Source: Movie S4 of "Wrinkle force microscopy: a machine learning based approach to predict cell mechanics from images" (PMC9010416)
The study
The authors culture cells on a soft silicone (PDMS) substrate whose plasma-hardened surface can buckle reversibly into wrinkles under cell forces. They train a neural network (GAN) on paired images and traction force microscopy data, mainly from A7r5 rat smooth muscle cells, to estimate forces from microscope images alone.

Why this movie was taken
It is one of four sample time-lapses applying the system to mouse embryonic fibroblasts (MEF); no drug or mutation is mentioned. The substrate is CY 52-276, parts A and B mixed 1.1:1. Single panel: grey is the microscope image (phase-contrast lens); magenta lines are probably the computer-extracted wrinkles (the movie legend does not say). Arrows show estimated traction force on a grid: direction by orientation, magnitude by colour, from blue (0) to dark red (200 Pa) on the bar at right. The arrows are computed, not seen directly. One frame every 5 min, 25 frames, no printed clock. Scale bar 20 µm.

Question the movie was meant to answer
What traction forces does the system estimate across the field, in which directions, and do they change over time?

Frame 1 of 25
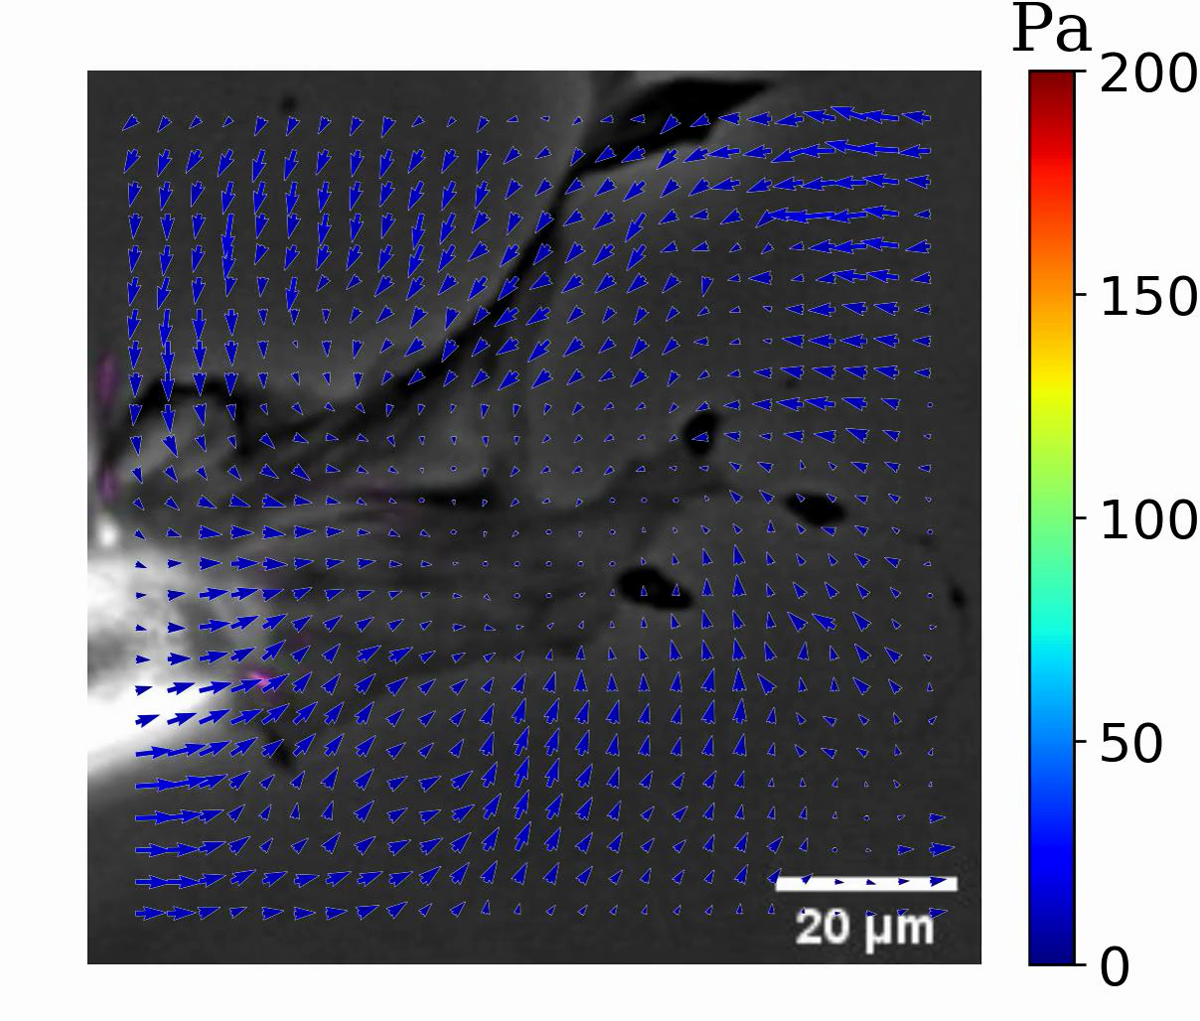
Embryonic fibroblasts here grip a soft silicone sheet and pull on it. In fibroblasts generally, myosin II slides actin filaments in stress fibres and the cortex, and integrin-based adhesions pass that tension to the substrate as inward traction. Where the compression is strong enough, the stiffened skin of the silicone buckles into wrinkles. A trained network estimates traction from the image, and the movie asks how strong these forces are, where they point and whether they change over two hours without any treatment.

At the start, a thin, spread region extends from a bright, thick body cut off by the field edge, probably a rounded or thick part of a cell. Faint streaks run along this sheet, which could be actin bundles or shallow substrate folds. Its dark, concave border suggests an edge under tension between anchored points, though cell outlines are hard to separate in phase contrast.

The estimated forces converge from all sides on the middle of the sheet and nearly vanish there, as expected for a cell contracting inward. They are very weak, no more than about 15 Pa, and only a few faint wrinkles seem to have been extracted, consistent with low tension. Arrows also cover apparently cell-free substrate, so individual vectors deserve caution.

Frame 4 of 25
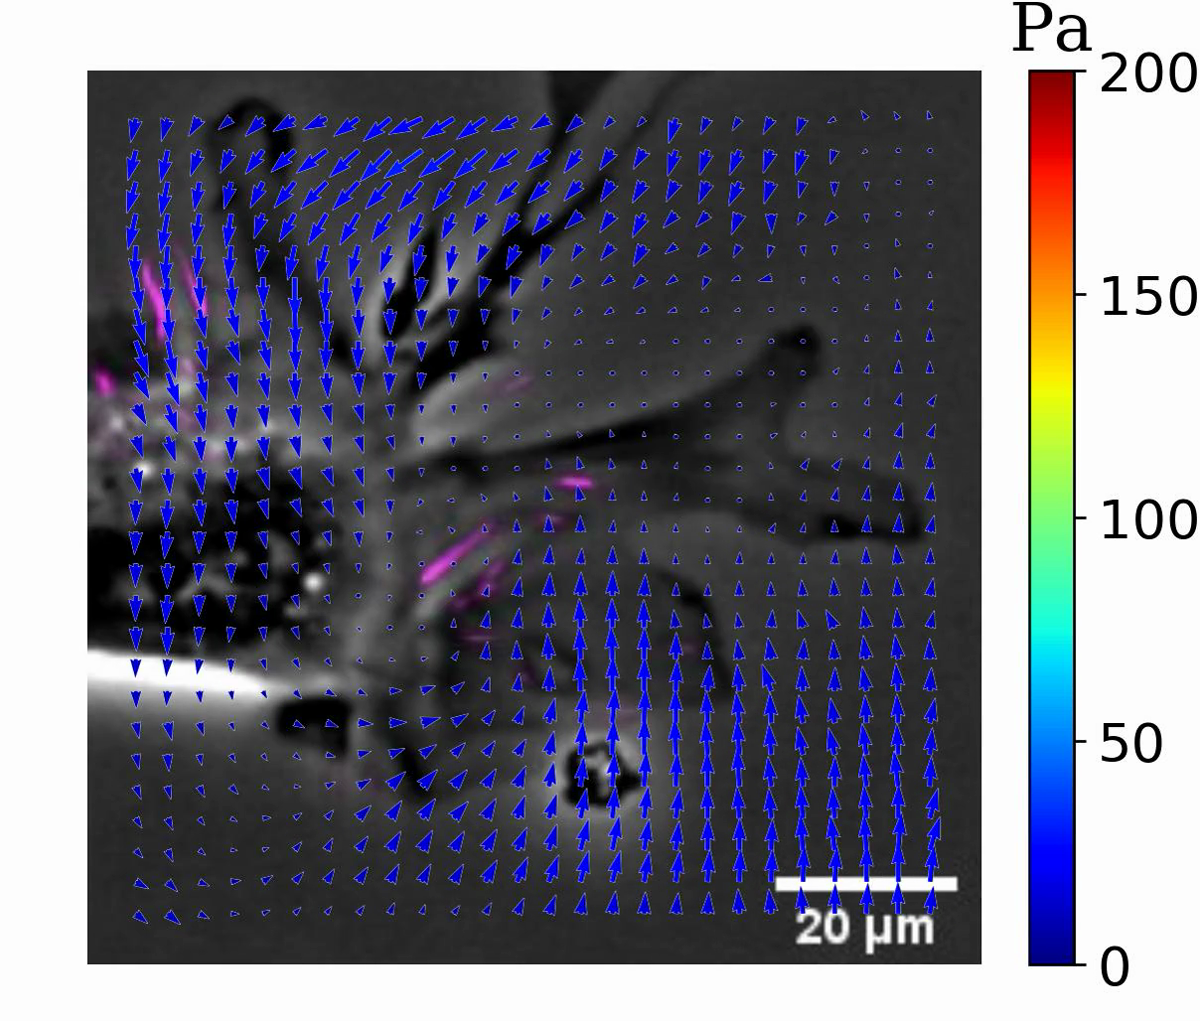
The fibroblast is moving its thick body into view while remodelling the thin sheet ahead of it. The rounded mass becomes a granular cell body, probably packed with organelles around the nucleus, and its front advances roughly 10 µm in 15 minutes, mostly in the first five. Ahead of it, the sheet divides into blunt-tipped arms, and a new finger appears on the upper side. The margin between two arms pulls back into a deep cleft, supporting the earlier idea of an edge under tension between anchored points. Actin polymerization probably extends the tips while actomyosin draws in the weakly attached margin.

Estimated traction first dips to about 10 Pa, then nearly triples to about 30 Pa in the last five minutes, as stronger wrinkles appear beside and ahead of the body. Tension thus seems to rise abruptly once the arms are spread. The dominant axis swings from along the cell's advance to across it in the same five minutes. Shifting adhesions could contribute, but arrows this uniform over bare substrate suggest that part of the swing comes from the estimate.

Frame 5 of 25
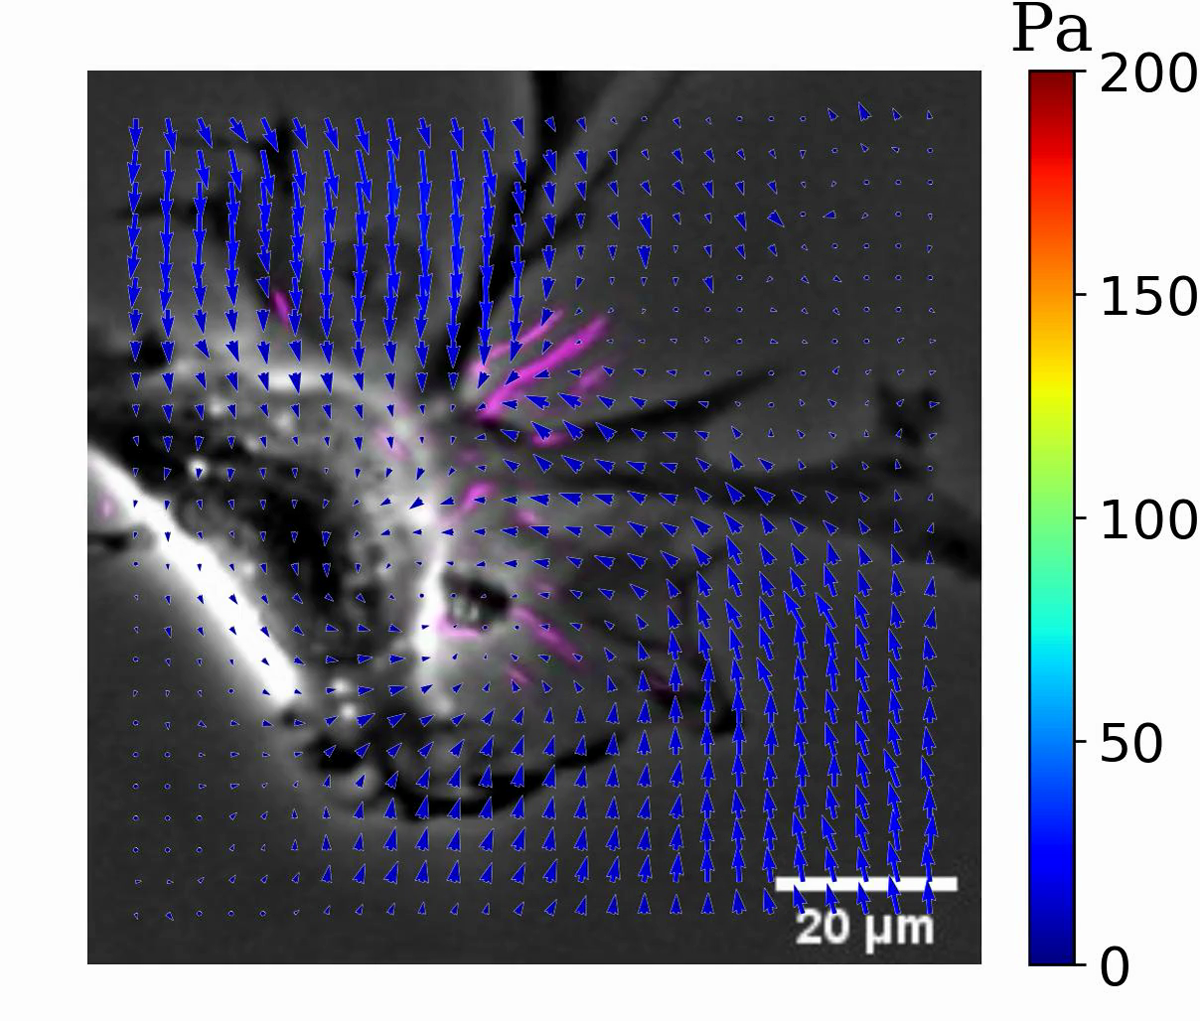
The fibroblast is hauling its body forward faster again while its thin front spreads and pulls back on the substrate. The body's front moves about 6 µm in five minutes, after only a few micrometres in the previous ten. Its trailing margin swings from lying along the path to a straight, oblique, thick edge, leaving bare substrate behind. Rear adhesions probably let go, allowing actomyosin tension to drag the body forward, though no adhesions are visible.

On the lower side, the sheet gains a broad, curved margin. One forward arm reaches the field edge while its neighbour thins, and the upper finger also thins. A particle ahead of the body now lies against it. If it is the same one, it moved over 20 µm in this interval and as far across bare substrate in the one before. Retrograde actin flow carries beads on 3T3 fibroblasts at about 47 nm/s, or 14 µm in five minutes (PMC5299216), so drift in the medium explains its path at least as well as transport by the cell.

Wrinkles now radiate from the base of the arms, and the estimate gains a component pointing from the arms toward the body, fitting inward pulling. The forces stay near 20–30 Pa, so their arrangement changes more than their strength.

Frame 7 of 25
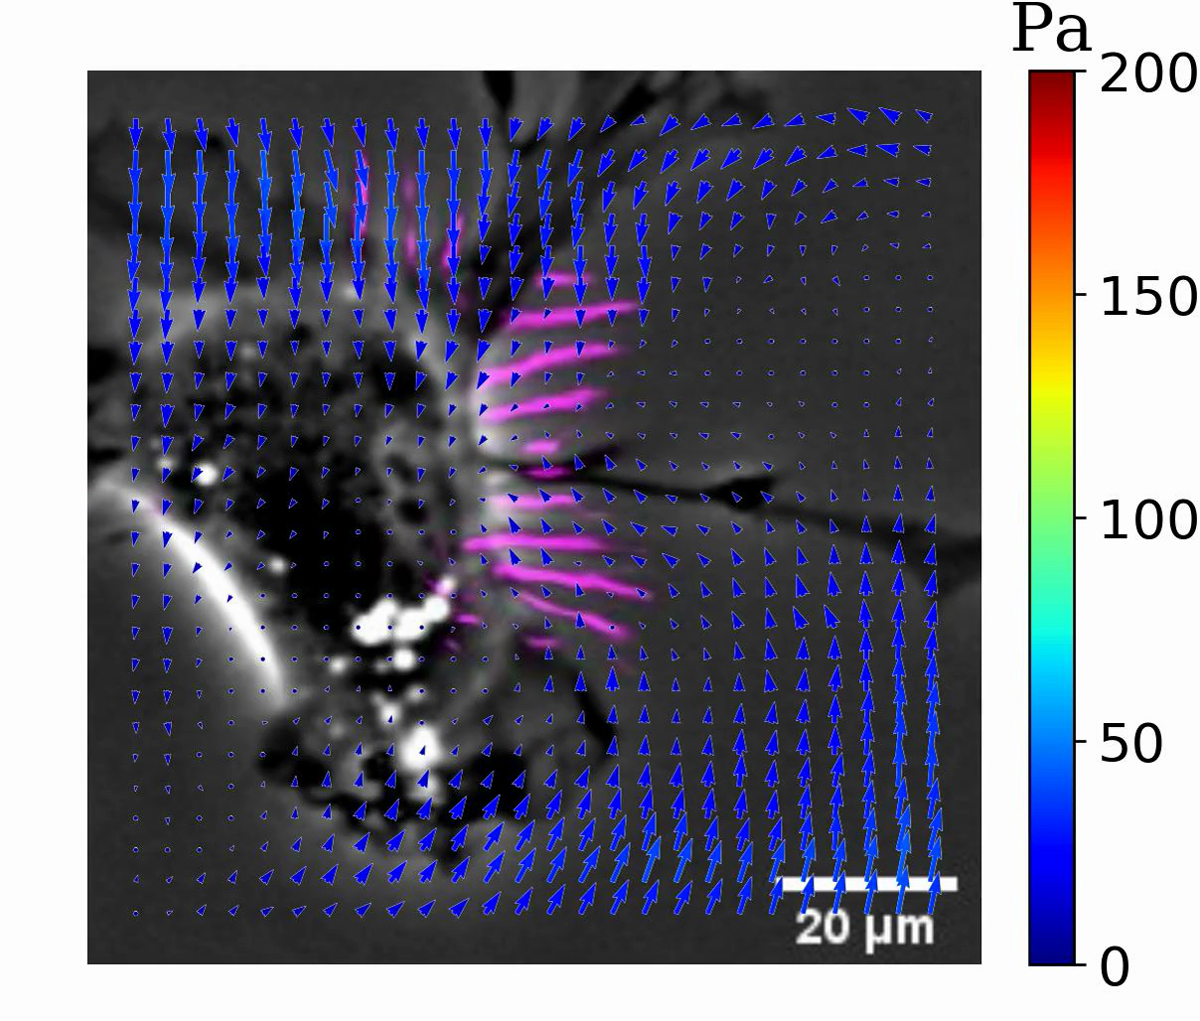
The fibroblast is gathering in its front and holding more tension against the substrate. Its forward sheet collapses: the upper arm disappears, the lower margin draws back more than 10 µm, and one process persists as a thin strand to the field edge. Actomyosin pulling on margins whose adhesions have let go would explain this. The body's front advances another 6–8 µm in the first five minutes and then stalls, while its rear corner hardly moves. The rear edge bows inward, as expected for a cortex under tension between anchored points.

Around the new front, scattered wrinkles become a regular array about 5 µm apart, running outward from the edge, and fainter ones appear above the body. Inward pulling stretches the silicone skin along these folds and squeezes it sideways, so they buckle. Peak estimated traction rises to about 40 Pa, mostly across the folds, but its maximum over bare substrate is doubtful. The particle at the front is gone, and bright granules appear in or on the lower body within five minutes. Uptake is possible, but a similar particle then lies off the cell's upper rear, so debris may simply be drifting past.

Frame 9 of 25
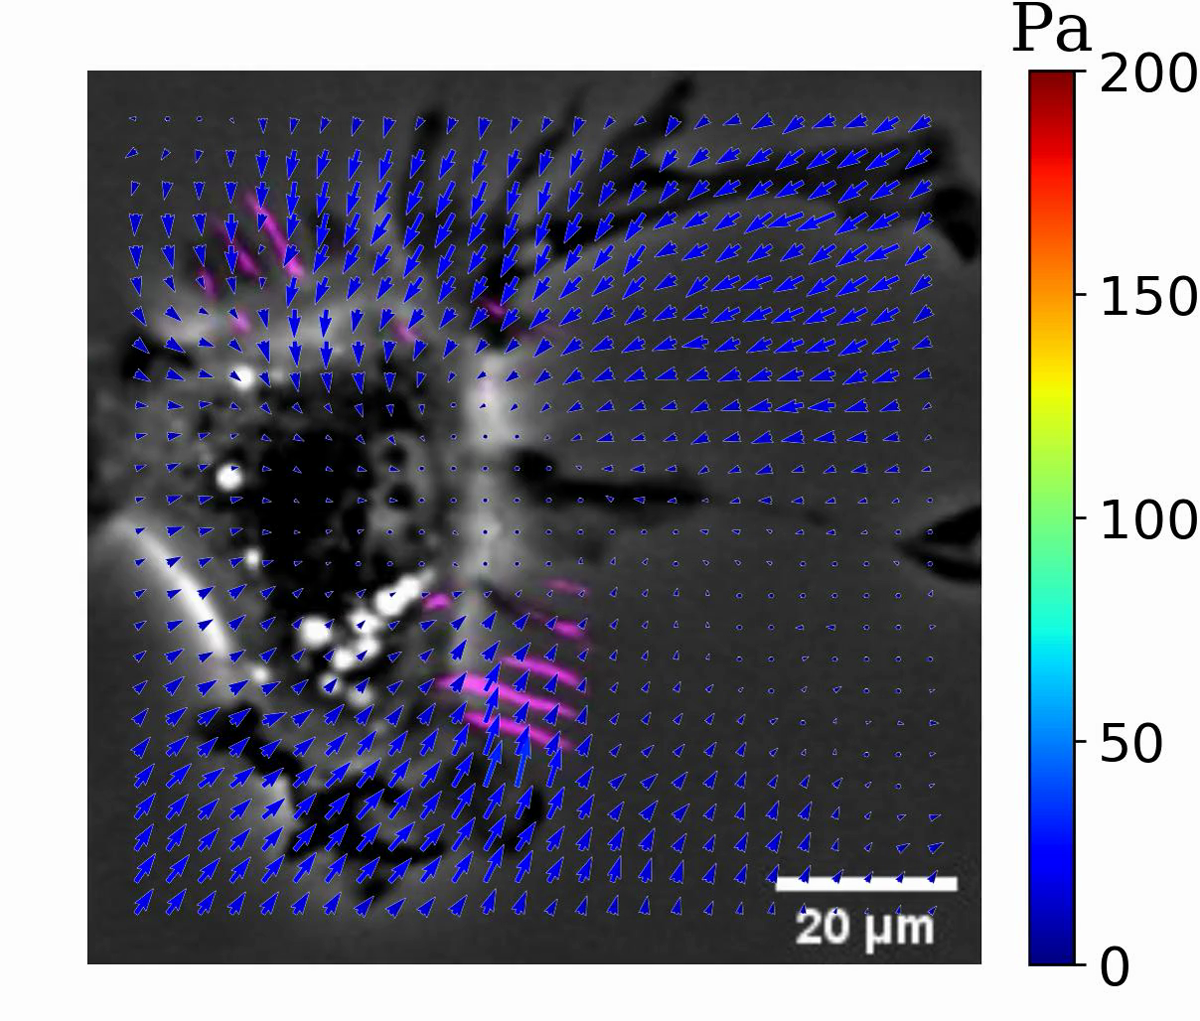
The fibroblast remains stalled and is shifting its grip to a new arm while its old strand gives way. Above the front, a process grows about 20 µm in 10 minutes and reaches the far field edge, with a concave lower margin that suggests tension between its tip and the body. Actin polymerization probably drives this extension. The old strand thins to a faint thread between a stub at the body and a pointed piece at the field edge, so it may be breaking or reduced to a retraction fibre. The lower body also spreads rearward in the last five minutes.

The wrinkles beside the upper front and strand flatten within five minutes, while a tight set strengthens below. Local tension therefore appears to be redistributed, and the skin's elastic buckling reverses.

Estimated traction peaks near 50 Pa above the body midway, then falls to roughly 15–35 Pa, converging on the body from most sides and along the new arm. This pattern fits inward pulling better, although vectors over bare substrate remain uncertain.

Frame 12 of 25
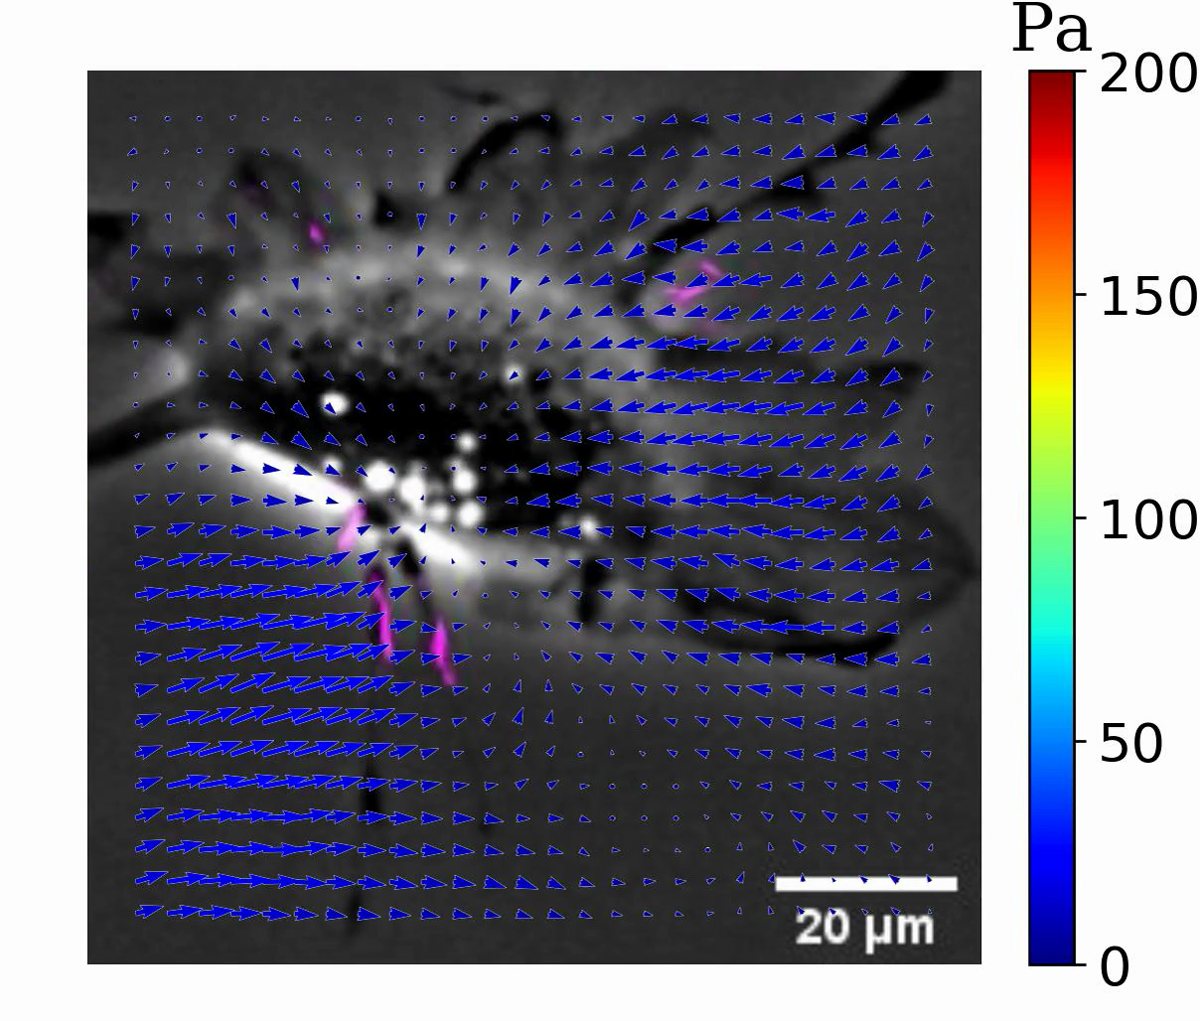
The fibroblast loads its lower anchor, then loses it and re-polarizes across the field. Its broad lower part first narrows to a neck while curved wrinkles pile up beneath, lying across the pull as expected for silicone squeezed between anchor and body. Estimated traction there peaks at about 60–65 Pa, the highest so far, and wrinkles fan out around the rounding body. Within the last five minutes the neck and the spread foot beyond it are gone. The cell margin now lies roughly 20 µm behind the neck's base and nearly 40 µm behind the foot's outer edge; thin threads, probably retraction fibres, trail below, and the curved wrinkles vanish. Adhesion failure under actomyosin tension would explain this sequence.

The body stretches between a rear process and a broad new sheet at the front, probably driven by actin polymerization. Traction falls to no more than about 30 Pa and now converges along this long axis, though the strongest arrows over bare substrate remain doubtful. The old strand does not seem to have broken; it reappears as a continuous, beaded thread before the sheet spreads around its path.

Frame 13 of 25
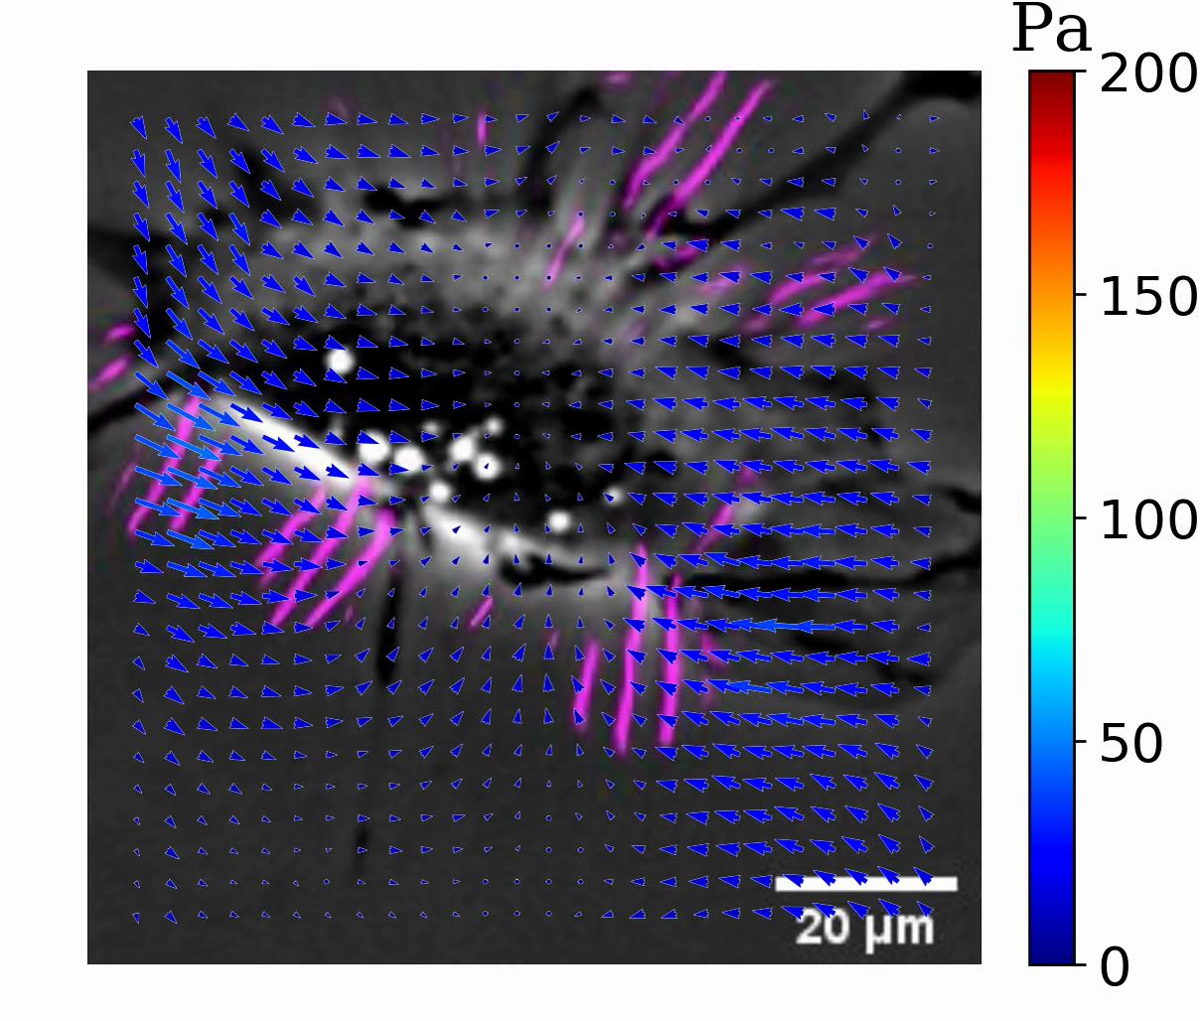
The fibroblast quickly rebuilds tension after losing its lower anchor and now pulls mainly between its rear process and its front. Wrinkles that were almost gone return within five minutes as sets beside both ends. Those near the rear and below the front lie across the body's long axis, as expected for silicone squeezed lengthwise; those above the front fan outward along its arms. Myosin II probably tightened the actin network again against the remaining adhesions.

Estimated traction rises to about 40–50 Pa at the rear process, opposed by roughly 30–40 Pa from the front, and nearly vanishes between them. The peak has moved from bare substrate to beside the cell, making this pattern more believable.

The broad front sheet appears to break into narrower arms that reach the field edge, perhaps as its margin draws in between adhesions. The granules shift a few micrometres away from the lost anchor, where a long thread remains, probably a retraction fibre.

